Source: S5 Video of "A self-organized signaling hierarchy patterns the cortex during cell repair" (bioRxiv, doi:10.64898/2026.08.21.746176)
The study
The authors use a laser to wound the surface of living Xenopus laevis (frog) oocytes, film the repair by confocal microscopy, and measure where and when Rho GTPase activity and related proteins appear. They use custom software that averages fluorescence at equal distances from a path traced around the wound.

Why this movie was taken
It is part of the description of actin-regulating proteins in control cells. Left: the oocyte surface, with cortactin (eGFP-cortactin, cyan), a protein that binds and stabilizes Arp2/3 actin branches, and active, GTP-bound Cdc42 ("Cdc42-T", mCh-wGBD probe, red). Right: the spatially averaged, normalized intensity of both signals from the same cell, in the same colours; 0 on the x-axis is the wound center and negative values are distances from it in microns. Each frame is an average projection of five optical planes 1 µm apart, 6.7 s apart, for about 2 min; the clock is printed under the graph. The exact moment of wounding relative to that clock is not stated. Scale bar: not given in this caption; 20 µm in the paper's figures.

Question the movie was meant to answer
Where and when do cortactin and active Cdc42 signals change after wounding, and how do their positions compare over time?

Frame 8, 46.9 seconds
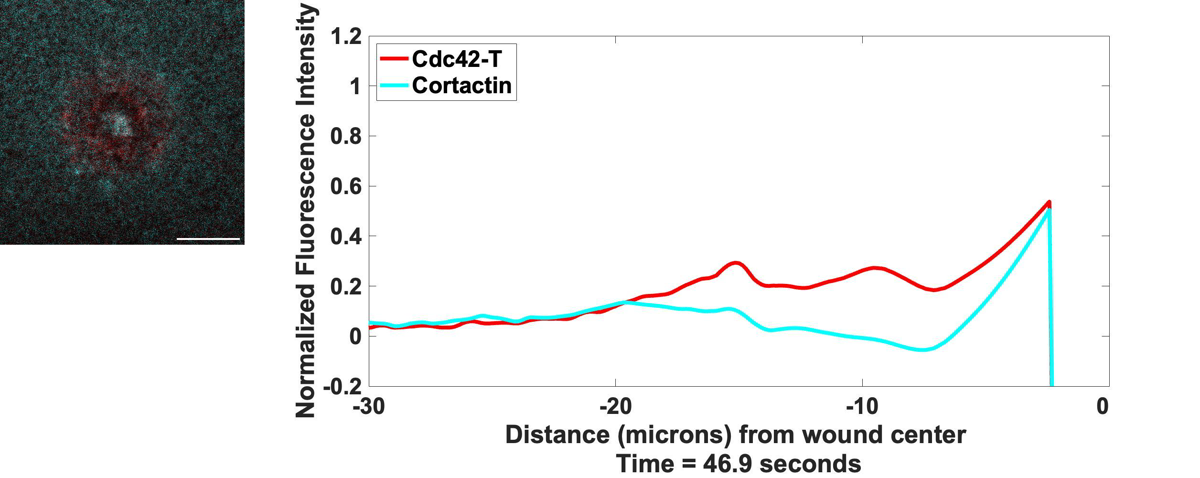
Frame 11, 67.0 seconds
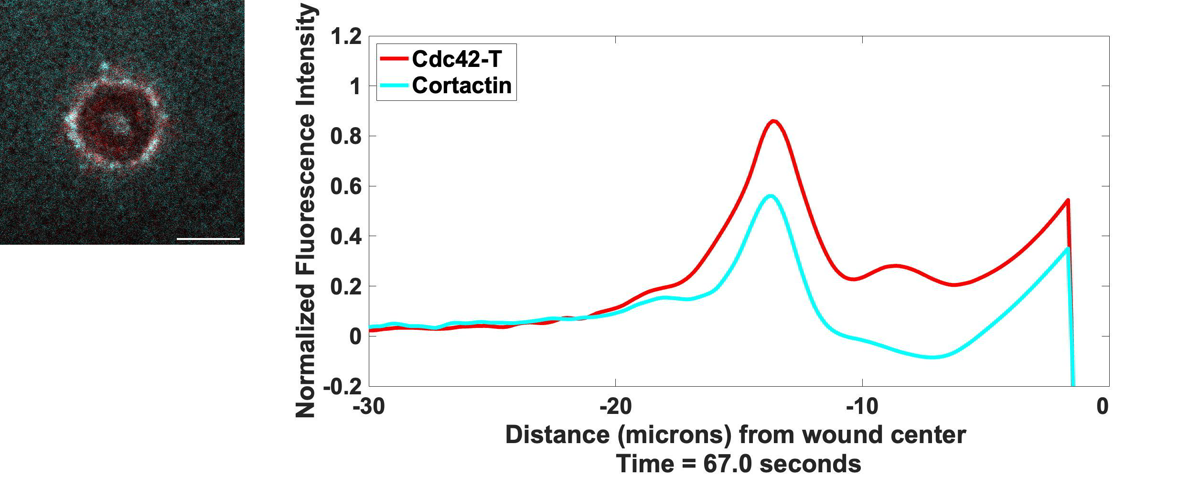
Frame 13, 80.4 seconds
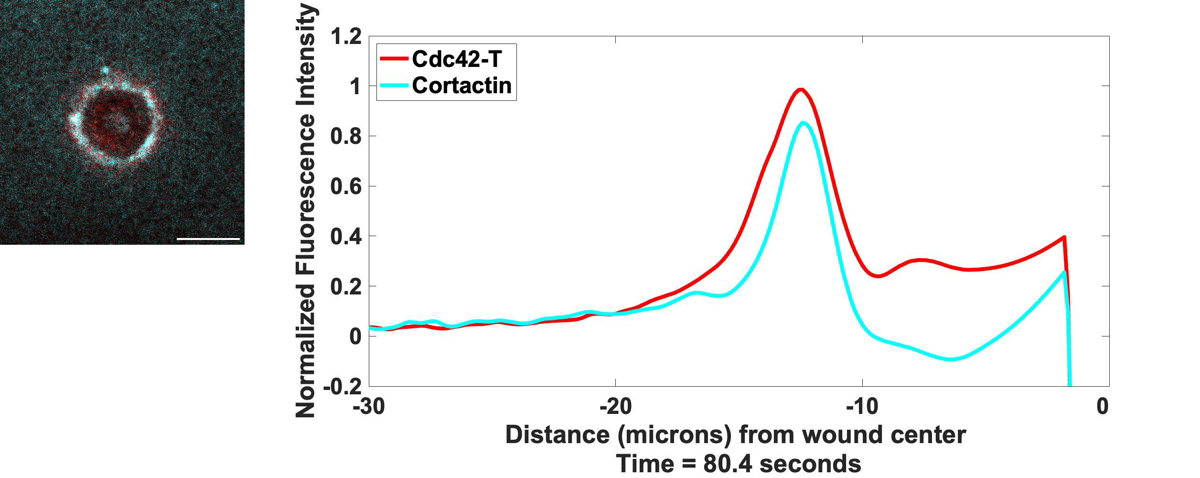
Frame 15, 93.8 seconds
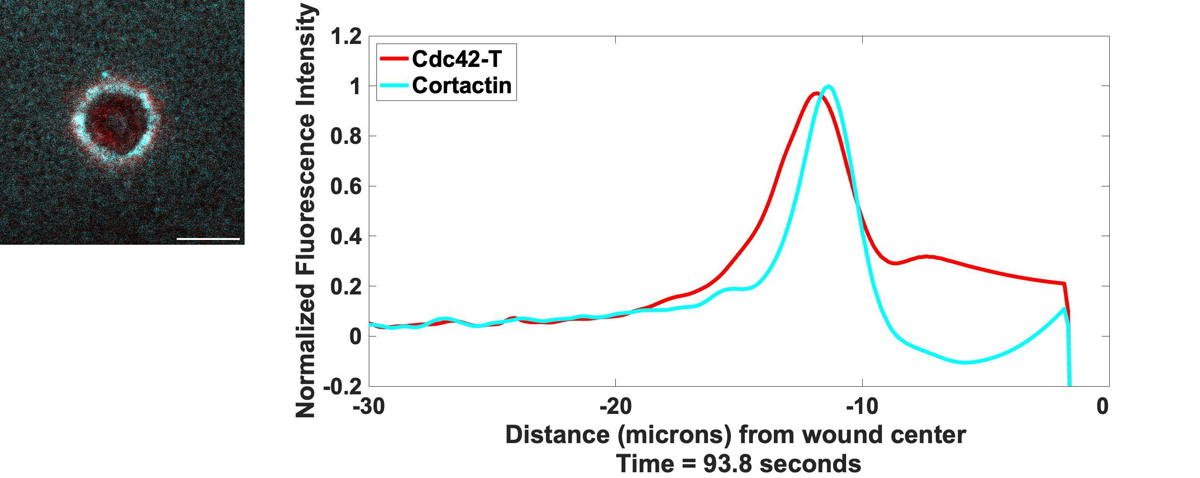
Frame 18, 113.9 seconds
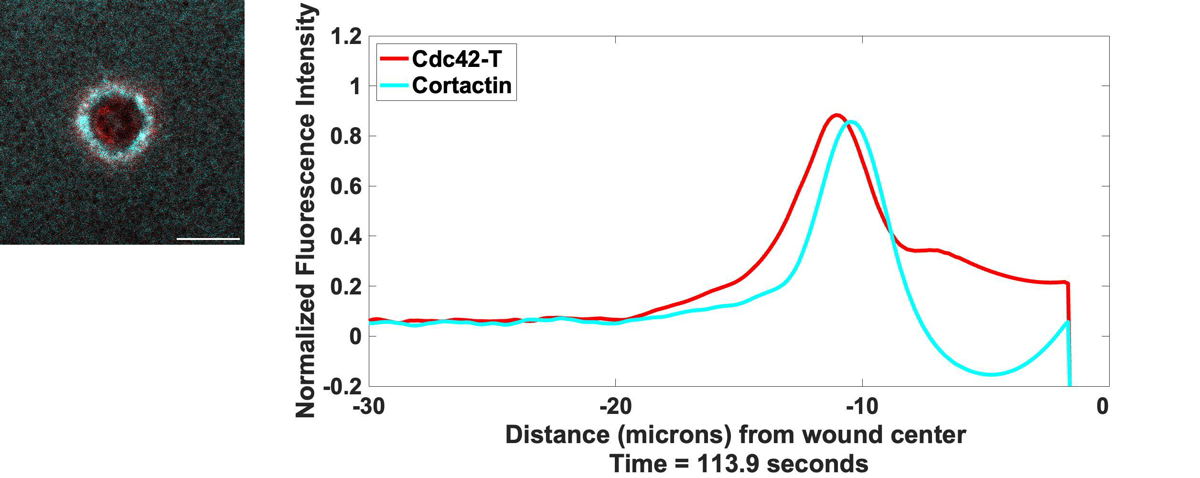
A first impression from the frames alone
A second, inner Cdc42 band travels inward with the ring and never gathers cortactin. Seen: a Cdc42 hump near 9 to 9.5 µm at 40 to 47 s persists at about 0.25 to 0.35, moves inward to about 7 µm by the end, and stays roughly 4 to 6 µm inside the main peak. A trough separates the two until it fills into a shoulder at 120.6 s. Cortactin is at or below baseline at the hump through most of the movie. Established: Rho activity normally sits inside the Cdc42 zone, and Abr in the Rho zone inactivates Cdc42. Inference: the trough may mark the Rho/Abr territory, leaving an isolated inner Cdc42 pool on patch membrane that lacks N-WASP or Arp2/3 or is under strong inhibition. Nonspecific binding of the probe to patch membrane would look similar.

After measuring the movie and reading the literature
Dim Cdc42-probe patch inside the healing ring
In five of seven filmed frog-oocyte wounds a patch of active-Cdc42 probe appears in the wound interior before the repair ring, and in the one wound where Rho was suppressed and the patch was present, the gap around it still formed, so Rho alone does not explain the gap.

What could not be tested comes first. No binding-dead probe, membrane marker or Abr manipulation is available, so the identity of the inner signal and any role of Abr are open. Only one wound tests whether Rho makes the trough.

When a frog oocyte is wounded, active Cdc42 forms a contracting ring. In this movie the Cdc42 probe also marks the interior. A hump near 9 µm appears at frame 6, drifts to about 6.4 µm by frame 18 and is gone as a separate maximum in frame 19. It exceeds background in 16 of 16 sectors in 13 of 13 frames, is absent before wounding, and cortactin is below background there.

The words 'band' and 'travels with the ring' are stronger than the data. Contrast with the outer trough is 4-8 grey levels and its interval includes zero in 4 of 9 frames. A fluorescence-poor hole accounts for part of the inner dip, though some contrast survives correction. The hump is slower than the ring and the gap narrows.

The pool occurs in 5 of 7 wounds examined, is a trace in S7 and absent in S4. In all 5 it precedes the ring. Its later behaviour differs: static edge in S1, rapid fading in S2, inward drift in S3. Cortactin absence holds for this wound; elsewhere a cortactin shoulder (S5A') or central cortactin without Cdc42 (Fig 5B, RGA) is plotted.

The first reader proposed that Rho, through Abr, carves the trough. In the S1 wound with Rho suppressed the trough still forms; relative depth is similar to control in frames 11-15 and greater later. Against my reading, it is shallower without Rho at frames 9-11, and Rho overlaps the trough in the control, so an early Rho contribution remains possible. Two other Rho-suppressed line scans have no pool and cannot decide. Two separately formed signals with an unlabelled gap is the simpler account, about 60% likely.

Whether the pool is active Cdc42 or trapped probe is unresolved. Both wGBD fluorophores show it, but direct targets N-WASP and Pak2 show no obvious counterpart by eye.

The preprint plots this very wound in Fig 4K and a similar signal in S1B'; its cortactin measurements in S4 concern the ring. I found no description in the text read. The nearest opened paper, PMC6910828, reports an inner pool of inactive Cdc42 coincident with Abr. What remains is a modest, already plotted observation; the Rho/Abr mechanism is not supported.

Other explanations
1. Rho/Abr carves the trough (first reader). About 15% as main cause; an early contribution is quite possible. For: Rho overlaps the trough in the S1 control; early trough shallower without Rho. Against: trough persists and deepens without Rho in 1 of 1 testable wounds; pool forms before a ring exists in 5 of 5. In S7, with strong Rho, Cdc42 falls to a flat interior with almost no pool: this shows the pool is optional, but does not test Abr. Abr was never imaged.

2. What the pool is - two options, compatible with the main explanation:
 a. Non-specific wGBD binding or trapping, about 50%. For: very variable between cells; no matching Toca-1, Arp2/3 or cortactin, and in the Fig 3 stills no obvious inner N-WASP or Pak2, though the Cdc42 probe is visible there (by eye); still visible with a wound-targeted Cdc42 GAP (Fig 2A). Against: not tied to one fluorophore (mRFP and eGFP), but both share wGBD.
 b. True Cdc42-GTP without effectors, about 40%. Not excluded.

3. Fluorescence-poor hole turns a disc into a band: a contributor in S5. Against it as sole cause: contrast survives full correction, and S2 has an annulus with no Toca-1 dip at 42 s.

4. Autofluorescence or bleed-through: below 10%; hump is red only.

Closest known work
PMC6910828 (Golding, Visco et al. 2019, eLife; opened by keyword). Same: frog oocyte wounds, wGBD probe, Cdc42 interior to the active zone, Abr link. Different: its inner Cdc42 adjoins the zone and is read as INACTIVE (inside the activity signal, coincident with Abr); here the pool is wGBD-positive, deeper and earlier.

Left as new: only the written description of an early, separate wGBD pool (5 of 7 wounds) and that one Rho-suppressed wound keeps its trough. The signal itself is already plotted by the source paper.

PMC12048676, PMC6223217, PMC9497110, PMC8509258: search openings only, not opened. Benink & Bement 2005, Vaughan 2011, Burkel 2012 and Davenport 2016 were not returned by the searches and not read; an earlier report there cannot be excluded.

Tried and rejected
- Bleed-through/autofluorescence for the hump: rejected.
- Averaging-software artefact: rejected, independent radial means agree.
- Noise: rejected for raised interior, not for band-to-trough contrast.
- Hole correction as full explanation: rejected, contrast survives.
- Co-travel as a rule: rejected. S1 pool edge static; S2 pool, 40.6 grey levels at frame 7 and 34.5 at frame 9, is 4.7 at frame 11; S3 plotted hump moves in while the ring barely moves.
- Negative control for the method: S4 interior is below background from frame 7, -6 to -34.
- Not used: S3 rows of a check (fitted centre is off the wound, so S3 rests on the plotted curve and images); a check frames where the ring enters 4-10 µm or the ring label is on the pool; a check early and late mislabelled rows. Curve digitising dropped.
- Correction to the first draft: file08 is S7 Video, not S8. S6 and S8 were not opened (5-movie limit).

